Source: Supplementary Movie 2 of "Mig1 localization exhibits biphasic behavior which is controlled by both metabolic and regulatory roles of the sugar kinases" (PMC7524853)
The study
The authors film living Saccharomyces cerevisiae in a microfluidic chip at 30 °C while switching the carbon source, and test how the sugar kinases Hxk1, Hxk2 and Glk1 affect the transcriptional repressor Mig1.

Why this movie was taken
Hxk1∆hxk2∆ cells carry a plasmid overexpressing Hxk1 and, from a matching cassette (TDH3 promoter), the fluorescent protein mAmetrine, a proxy for kinase expression level. Medium is switched from 510 mM ethanol to 220 mM mannose (stated as 0 min), then back to ethanol (stated as 720 min). Panels, left to right: out-of-focus brightfield; Mig1-GFP (green); Nrd1-mCherry (red, presumably the nuclear marker); overlay of these three; mAmetrine (cyan). The printed clock runs from 0 to 840 min; its zero is presumably the switch to mannose. Images were nominally taken every 5 min after the switch, mAmetrine only every fourth time point. 40× objective; no scale bar.

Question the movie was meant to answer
Where is Mig1-GFP over time around the medium changes, and how do individual cells with different mAmetrine levels grow and divide?

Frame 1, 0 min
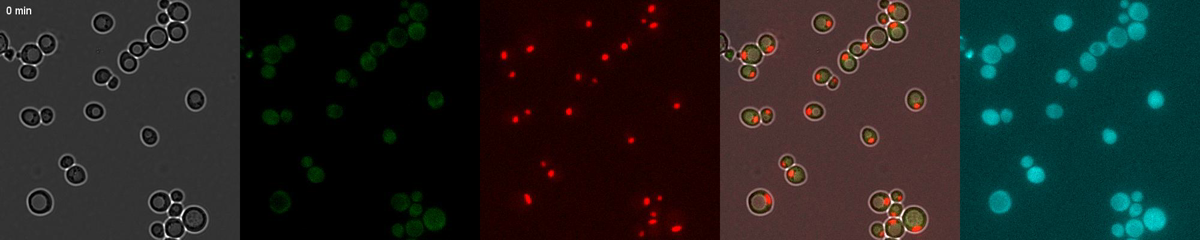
Each yeast cell here links sugar uptake to gene control. When fermentable sugar is plentiful, the kinase Snf1 is normally held inactive and dephosphorylated Mig1 enters the nucleus to repress genes for using other carbon sources. On ethanol, active Snf1 phosphorylates Mig1, which is exported. Mannose enters through hexose transporters and must be phosphorylated before glycolysis can use it. These cells lack native Hxk1 and Hxk2, so plasmid Hxk1 supplies that step, along with any Glk1 present, which is known to accept mannose. The switch tests whether Hxk1 dose shapes Mig1 localization and growth.

At the clock's zero, the cells look derepressed, as expected in ethanol: Mig1-GFP is faint and spread through the cell bodies, with no concentration at the compact Nrd1-marked nuclei. In some larger cells Nrd1 lies near the periphery, probably because a large vacuole displaces the nucleus.

The cells already differ in mAmetrine, implying unequal Hxk1 expression, probably through plasmid copy number. In the close-up, an isolated cell is dimmer than the larger member of a nearby pair. Some GFP-channel variation could be mAmetrine bleed-through, so nuclear enrichment matters more than brightness. Small cells attached to larger ones suggest budding, but one frame cannot show whether they are dividing.

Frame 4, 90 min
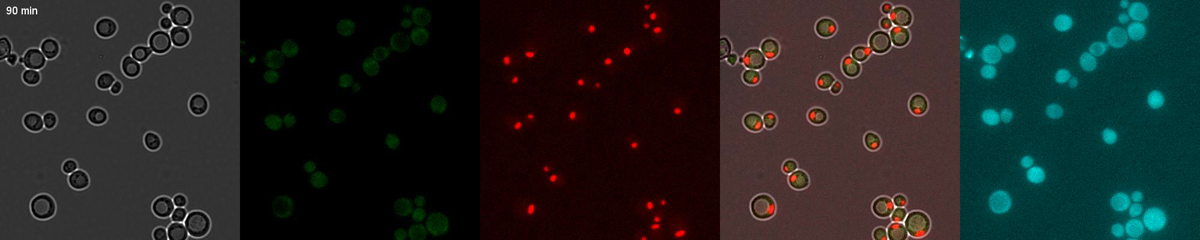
Ninety minutes on the clock, these cells still behave as ethanol-adapted cells: they neither move Mig1 into the nucleus nor resume growth. Mig1-GFP stays faint and diffuse, with no build-up at the Nrd1-marked nuclei at 30, 60 or 90 min. Yeast given abundant glucose import Mig1 quickly and almost in step, with little difference between cells in response time (PMC5460408), so slow nuclear transport is an unlikely explanation.

The small cells next to larger ones do not enlarge and no new buds appear, so the pairs may be arrested or already divided. The simplest reading is that mannose has not yet reached the cells. Images come every 30 min rather than the 5 min stated for after the switch, and the wild-type cells of the companion movie, on the same clock, also keep Mig1 diffuse. A metabolic delay in the mutants is therefore not needed to explain the quiet.

In one large cell the nucleus moves gradually around the vacuole's edge, supporting vacuolar displacement, though the whole cell may be rotating. The mAmetrine image has not been refreshed since the start, so it cannot show whether expression changed.

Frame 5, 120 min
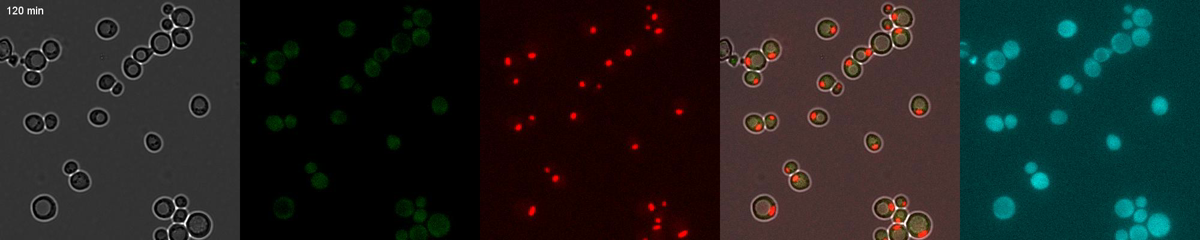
At two hours on the clock, the cells still show no sign that a fermentable sugar has arrived. Mig1-GFP remains faint and diffuse at the Nrd1-marked nuclei, and no new buds or clear enlargement are visible. Several small-and-large pairs have an Nrd1 spot in each partner. This favours nuclear division having already finished over buds stalled before mitosis, although cell separation cannot be judged here.

The refreshed mAmetrine image shows that expression differences mostly persist: the isolated cell is still dimmer than its bright neighbours. The smaller member of one pair is now closer in brightness to its partner, perhaps through continued synthesis or maturation of mAmetrine, although a focus change could contribute. If mAmetrine tracks Hxk1, low kinase expression cannot explain the lack of response, because bright cells also lack nuclear Mig1 and visible growth. The wild-type companion cells, with their own hexokinases, are equally unresponsive over these two hours, so the medium is more likely still ethanol than the mutants blocked after mannose phosphorylation.

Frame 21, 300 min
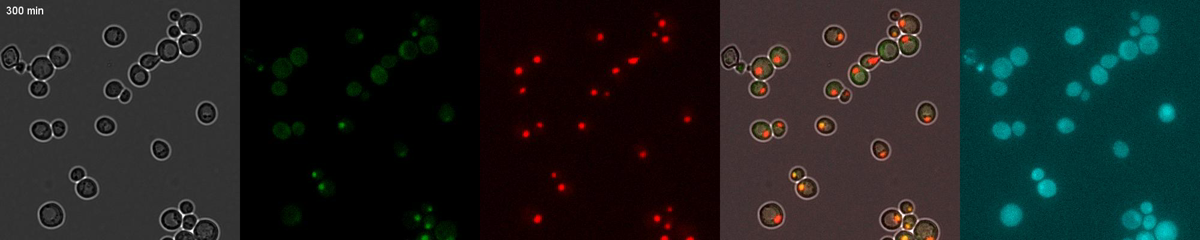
The yeast now respond as if fermentable sugar has arrived: Mig1 is still diffuse at 240 min but concentrated at Nrd1-marked nuclei in nearly all cells at 245 min. This fits Snf1 inactivation and Mig1 dephosphorylation. Image spacing also shortens to 5 min at 240 min, so mannose probably arrived then.

Many cells do not hold the response. The left cluster loses most of its nuclear signal within 5 min, and by 280 min only about half the cells keep a spot. At 300 min it is clear mainly in the isolated cell, one pair, part of the lower cluster and a few cells at the far end of the upper chain. Wild-type cells in the companion movie still hold strong nuclear Mig1 at 300 min, so rapid exit belongs to these mutants rather than to mannose itself. Perhaps mannose phosphorylation drains ATP and reactivates Snf1 in the cells that lose it.

Mig1 retention does not follow mAmetrine: the isolated cell was among the dimmest beforehand, while a bright lone cell gains little nuclear Mig1. Between 240 and 260 min the isolated cell's mAmetrine jumps while the nearby pair dims. That is too fast for protein turnover and opposite in neighbours, so a pH change is as plausible as focus. No new buds are evident.

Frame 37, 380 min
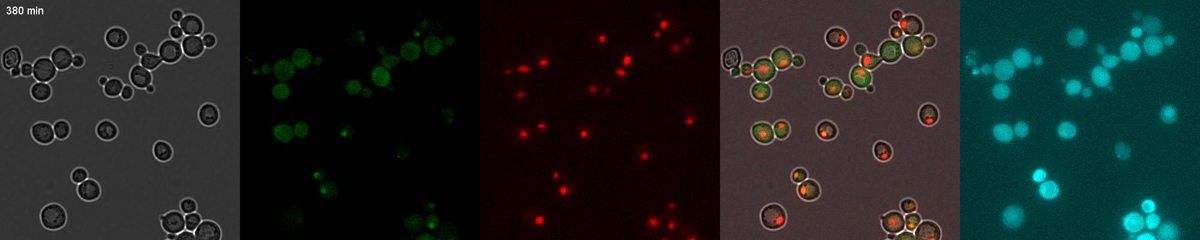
The cells now split into different fates on the same mannose. In the upper left cluster, the upper chain and the central small-and-large pair, which have mostly diffuse Mig1, new buds appear from about 325 min and enlarge by 380 min. In the left cluster a nucleus stretches toward its bud at 370 min and forms a separate small Nrd1 spot by 380 min, so mitosis is brisk. These cells have resumed growth, presumably drawing energy from mannose, without holding Mig1 in the nucleus.

The isolated cell, the lower pair and part of the lower cluster keep nuclear Mig1, though it weakens, and most show no clear bud. The pair and cluster are now the brightest in mAmetrine, but they were not all so before mannose. High Hxk1 may sustain repression and restrain growth, or cells that do not divide may simply accumulate undiluted protein.

Lone, non-budding cells lose mAmetrine and Mig1-GFP together while keeping a compact Nrd1-mCherry spot; two still show a weak nuclear Mig1 signal. Energy failure that acidifies the cytosol could dim these two proteins more than mCherry, although reduced synthesis or leakage is possible. In other yeast, cells whose upper glycolysis outruns the lower part lose ATP and pH control (PMC5349229).

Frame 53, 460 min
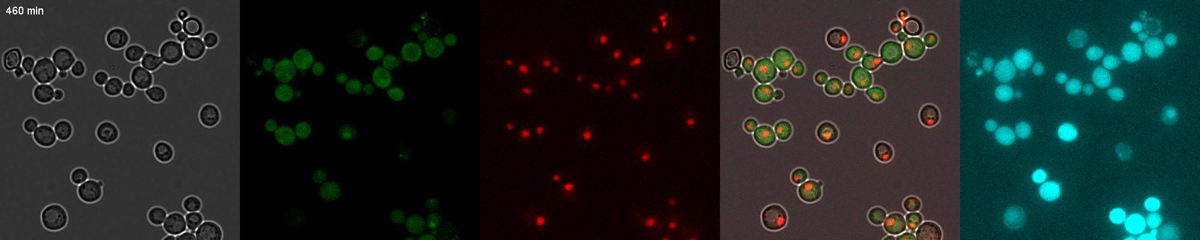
Growth on mannose now spreads to cells that had been holding Mig1 in the nucleus, and their Mig1 begins to pulse rather than simply leave. The isolated cell's spot vanishes at 430-445 min and is back from 450 min. In the lower pair the larger cell loses and regains its spot at about 420-435 min before both cells are diffuse at 460 min, when the larger one shows a small bump, probably a new bud. The bright lower cluster enlarges a bud begun at about 380 min. High Hxk1 therefore does not permanently block growth. Fluctuating Snf1 activity could cause the pulses; transient Mig1 shuttling in single cells is known from other work (PMC5460408).

The early responders keep cycling: buds along the chain swell toward mother size, more Nrd1 spots show nuclei reaching daughters, and the lowest cell of the left cluster starts a bud at about 420-440 min. Their diffuse Mig1-GFP also brightens.

At the far end of the chain, a large cell and a small cell beside it collapse between 385 and 390 min: the large one empties to a fluorescent rim and Nrd1 condenses into clumps, so they have probably died.

The isolated cell's mAmetrine climbs without budding, perhaps because nothing dilutes it. The lone cells still do not bud, and one keeps a weak nuclear Mig1 signal. They were not dim at the start, so too little Hxk1 is an unlikely cause; lost viability fits better.

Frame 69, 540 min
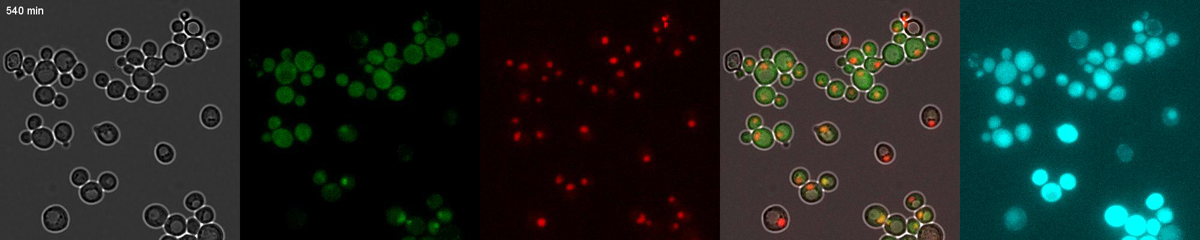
The highest-mAmetrine cells now grow and divide as well, so high Hxk1 expression does not prevent growth on mannose. In the lower pair, the earlier bump becomes a clear bud by about 485 min and is approaching mother size by 540 min. The mother's nucleus stretches toward it at about 515 min and gives it its own Nrd1 spot by 525 min, and its strong mAmetrine fits cytoplasm inherited from the mother.

Mig1 keeps pulsing in these cells. In the isolated cell it enters and leaves within 5-10 min, always at the Nrd1-marked nucleus, and by 540 min it is clear again in the new daughter and several cluster cells. Growth therefore does not require lasting Mig1 exit. Fluctuating Snf1 activity, perhaps following sugar flux and ATP, could explain it.

In the bright lower cluster, a bud grows as large as its mother while Nrd1 straddles their neck from about 480 min to the end of this interval. Moderate-mAmetrine cells earlier passed this stage within about 20 min, so nuclear division in this pair is probably delayed.

The isolated bright cell becomes pointed from about 500 min, probably polarising to bud. The moderate-mAmetrine clusters keep adding buds with diffuse Mig1, while the dim lone cells remain inactive.

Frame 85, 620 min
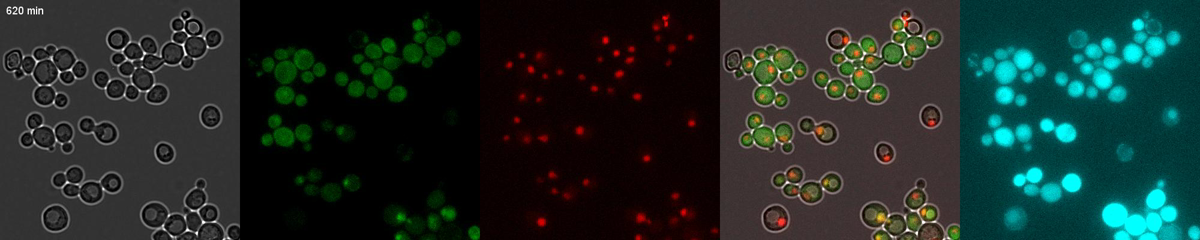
The late responders are now in active bud growth on mannose. The isolated cell's polarised tip becomes a bud: a small swelling beyond a drawn-out neck by 555 min, nearly three-quarters of the mother's diameter by 620 min. No separate Nrd1 spot is clear in it yet, so mitosis probably lies ahead. In the lower group, the mother and her smaller neighbour both bud by about 570 min. The neighbour does so with Mig1 concentrated in its nucleus and the mother with Mig1 diffuse, so Mig1 exit is not required to start a bud. By 620 min the mother's bud holds its own nucleus, whereas the recently formed daughter remains unbudded and mostly keeps nuclear Mig1. Daughters normally spend longer in G1, so this lag need not reflect Mig1.

The lower mother loses mAmetrine as it grows its bud, and the isolated mother dims slightly. That supports dilution by growth, but the small bud adds little volume and the unbudded daughter stays bright, so uneven plasmid inheritance could also contribute. Kinase dose is therefore probably drifting within lineages.

In the bright lower cluster, the mother and her now larger bud still share Nrd1 across the neck, with a strong Mig1 spot on the bud side. Moderate-mAmetrine cells keep Mig1 diffuse, and the dim lone cells remain inactive.

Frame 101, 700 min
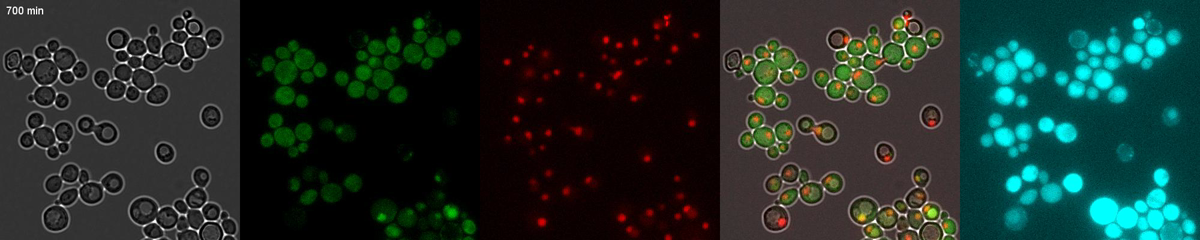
The highest-mAmetrine cells now build daughters on mannose while some still hold Mig1 in the nucleus, so nuclear Mig1 does not itself block growth. In the bright lower cluster, the mother and her oversized bud finally separate their nuclei: the Nrd1 that had straddled the neck stretches at 635 min and lies as one spot in each body by 645 min. The larger of the two, now the cluster's largest cell, loses its Mig1 spot at about 645-650 min, regains it from 655 min and expands without a bud of its own. Nearby, a bud that was tiny at 620 min swells to about two-thirds of its mother's diameter by 700 min, and a second small bud beside that mother enlarges from about 630 min. The first bud becomes intensely mAmetrine-positive while its mother dims from about 660 min, fitting shared cytoplasm and dilution.

The isolated cell's bud reaches about three-quarters of mother size, and from about 680 min its Nrd1 extends into the neck, a nucleus entering or dividing. In the lower group, by contrast, the mother's neighbour divides its nucleus within about 10 min (650-660 min) and soon buds again. The bright daughter remains unbudded although its Mig1 spot softens, so Mig1 exit does not promptly trigger budding.

Moderate-mAmetrine clusters keep Mig1 diffuse and enlarge their buds. The dim lone cells remain inactive, their residual mAmetrine-channel signal partly confined to internal patches, perhaps vacuolar or autofluorescent.

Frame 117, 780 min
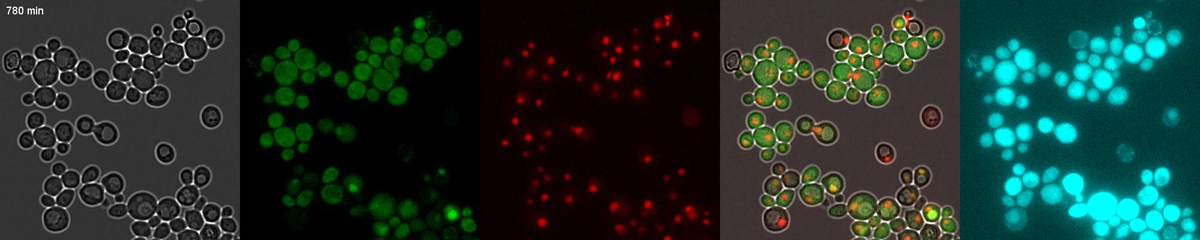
The highest-mAmetrine cells start buds that had been held back, so even strong kinase expression does not stop cell-cycle entry. The largest cell of the lower cluster loses its Mig1 spot by about 720 min, forms a bump by 740 min and has an elongated bud by 780 min. The bright daughter's Mig1 pulses: diffuse to 730 min, nuclear at 740-745 min, then diffuse again at 750-765 min, when its bud emerges. From 770 min Mig1 is strongly nuclear while the bud remains small. In both cells the bud thus emerges while Mig1 is out of the nucleus, though two cells cannot show that exit is needed.

The isolated cell and its bud grow only slowly, and Nrd1 stays stretched at their neck for about 100 min. Other cells here pass this stage in 10-20 min, so nuclear division is probably stalled.

The upper dim lone cell abruptly loses its compact Nrd1 spot between 715 and 720 min, leaving a faint haze inside the cell, which suggests nuclear breakdown and cell death.

No shared response follows the stated return to ethanol at 720 min. In the companion wild-type movie, on the same clock, colony growth stops and Mig1 leaves the nuclei by 725-730 min. Here the colony keeps expanding at nearly its earlier rate, with persistent spots and new buds, so these cells probably still had mannose.

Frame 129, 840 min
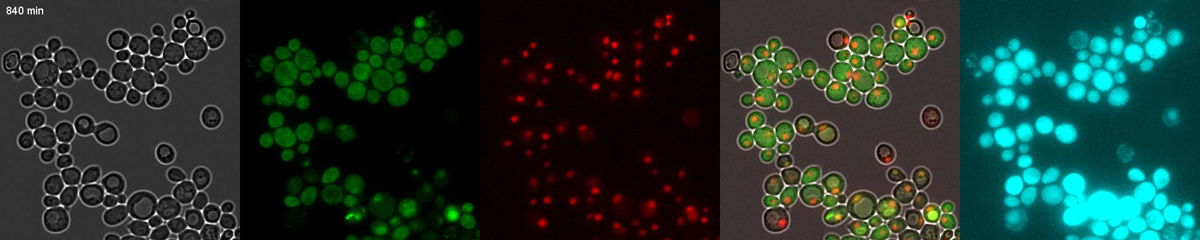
The cells still behave as though mannose is present two hours after the stated return to ethanol: the clusters grow and push neighbours apart, with no shared loss of nuclear Mig1. Wild-type cells in the companion movie stay arrested with diffuse Mig1 over the same two hours, so the ethanol return that acted there apparently did not reach, or did not act on, the cells filmed here.

The isolated cell finally divides its nucleus. Its Nrd1 is still stretched across the neck at 800 min, but lies as two compact spots, one in each body, at 805 min and stays so. After about two hours at the neck the separation itself took about 5 min, which suggests a delay before anaphase completed rather than slow movement. High mAmetrine alone does not impose it: the largest lower-cluster cell passes its nucleus through the neck and separates it within about 10 min (810-820 min).

That cell's elongated bud then gains bright GFP. At first it overlaps the newly arrived Nrd1 spot, as expected for Mig1 import, but by 835 min several clumps extend beyond the nucleus, so aggregated protein or autofluorescent bodies are possible.

In the lower group, the bright daughter's Mig1 switches on and off between frames from 815 to 840 min while its bud grows only slowly. Moderate-mAmetrine cells keep Mig1 diffuse, and the dim lone cells stay inactive.

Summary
Hxk1 phosphorylates incoming mannose, feeding glycolysis. Abundant sugar normally inactivates Snf1, so dephosphorylated Mig1 enters the nucleus and represses genes for alternative carbon sources.

From 0 to 240 min Mig1-GFP stayed diffuse and cells did not visibly grow. At 245 min Mig1 was at Nrd1-marked nuclei in nearly all cells (16 of 18 followed), so mannose probably arrived at 240 min on this clock. Some cells lost most of the signal within 5 min, and about half kept it at 280-300 min. Wild-type cells in the companion movie held it through this period.

Fates then split. Moderate-mAmetrine clusters kept Mig1 mostly diffuse, budded from about 325 min and kept dividing. The isolated cell, lower pair and part of the lower cluster held nuclear Mig1 longer, became the brightest in mAmetrine and mostly budded later; from about 400 min their Mig1 pulsed. Four lone cells lost mAmetrine and never budded, and two cells at the end of the upper chain collapsed at 385-390 min. Growth continued to 840 min with no shared Mig1 exit.

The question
The movie answers this partly. Mig1 is diffuse to 240 min, nuclear in nearly all cells at 245 min, retained in about half at 300 min, and afterwards mostly diffuse in moderate cells but pulsatile in the brightest ones. Moderate-mAmetrine cells bud early and repeatedly; the brightest mostly bud later, sometimes with nuclear Mig1 (570 min). High mAmetrine is thus associated with prolonged or recurrent nuclear Mig1 and delayed growth, but not permanent arrest. Cause is unproven: among 18 cells followed, mAmetrine before mannose did not predict who kept nuclear Mig1 at 300 min, and undivided cells may become bright because nothing dilutes the protein. Bleed-through is small: at 460 min the isolated cell, brightest of those followed outside the pair and lower cluster, had less diffuse GFP than moderate cells. The brightest cells later saturate the mAmetrine display. The 720 min return had no visible effect here or in the Hxk2 companion movie, whereas wild-type cells on the same clock stopped growing and lost nuclear Mig1 by 725-730 min; mannose probably persisted in this recording.

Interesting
1. The lone cells that stopped were not low expressers: three of the four were as bright as or brighter than most growing cells before mannose. They lost mAmetrine and Mig1-GFP while Nrd1-mCherry stayed compact, until one nucleus dispersed at 715-720 min. Mannose phosphorylation may have outrun downstream metabolism, causing energy failure, acidification or death; about 7% of wild-type yeast fail a sugar start-up in this way (PMC5349229). The loss is clear; the cause is uncertain. Test with ATP and pH sensors, a viability dye and an ethanol-only control.

2. Nuclear Mig1 came and went within 5-10 min in growing, high-mAmetrine cells, at an Nrd1 spot that stayed visible, so focus is an unlikely cause. Wild-type cells also pulse later on mannose. Unstable sugar flux and Snf1 activity may drive it. Test with a Snf1 activity reporter, faster imaging and titrated Hxk1.

3. Two high-mAmetrine cells kept Nrd1 across the bud neck for about two hours or more, the isolated cell from about 680 to 800 min and a lower-cluster cell from about 480 to 640 min, before separating nuclei within about 5-10 min. Moderate cells took 10-20 min in all, and other bright cells were also fast. An energy shortage or a checkpoint may delay anaphase. The delay and its completion are clear; the link to Hxk1 is not. Test with spindle and histone markers across Hxk1 doses.

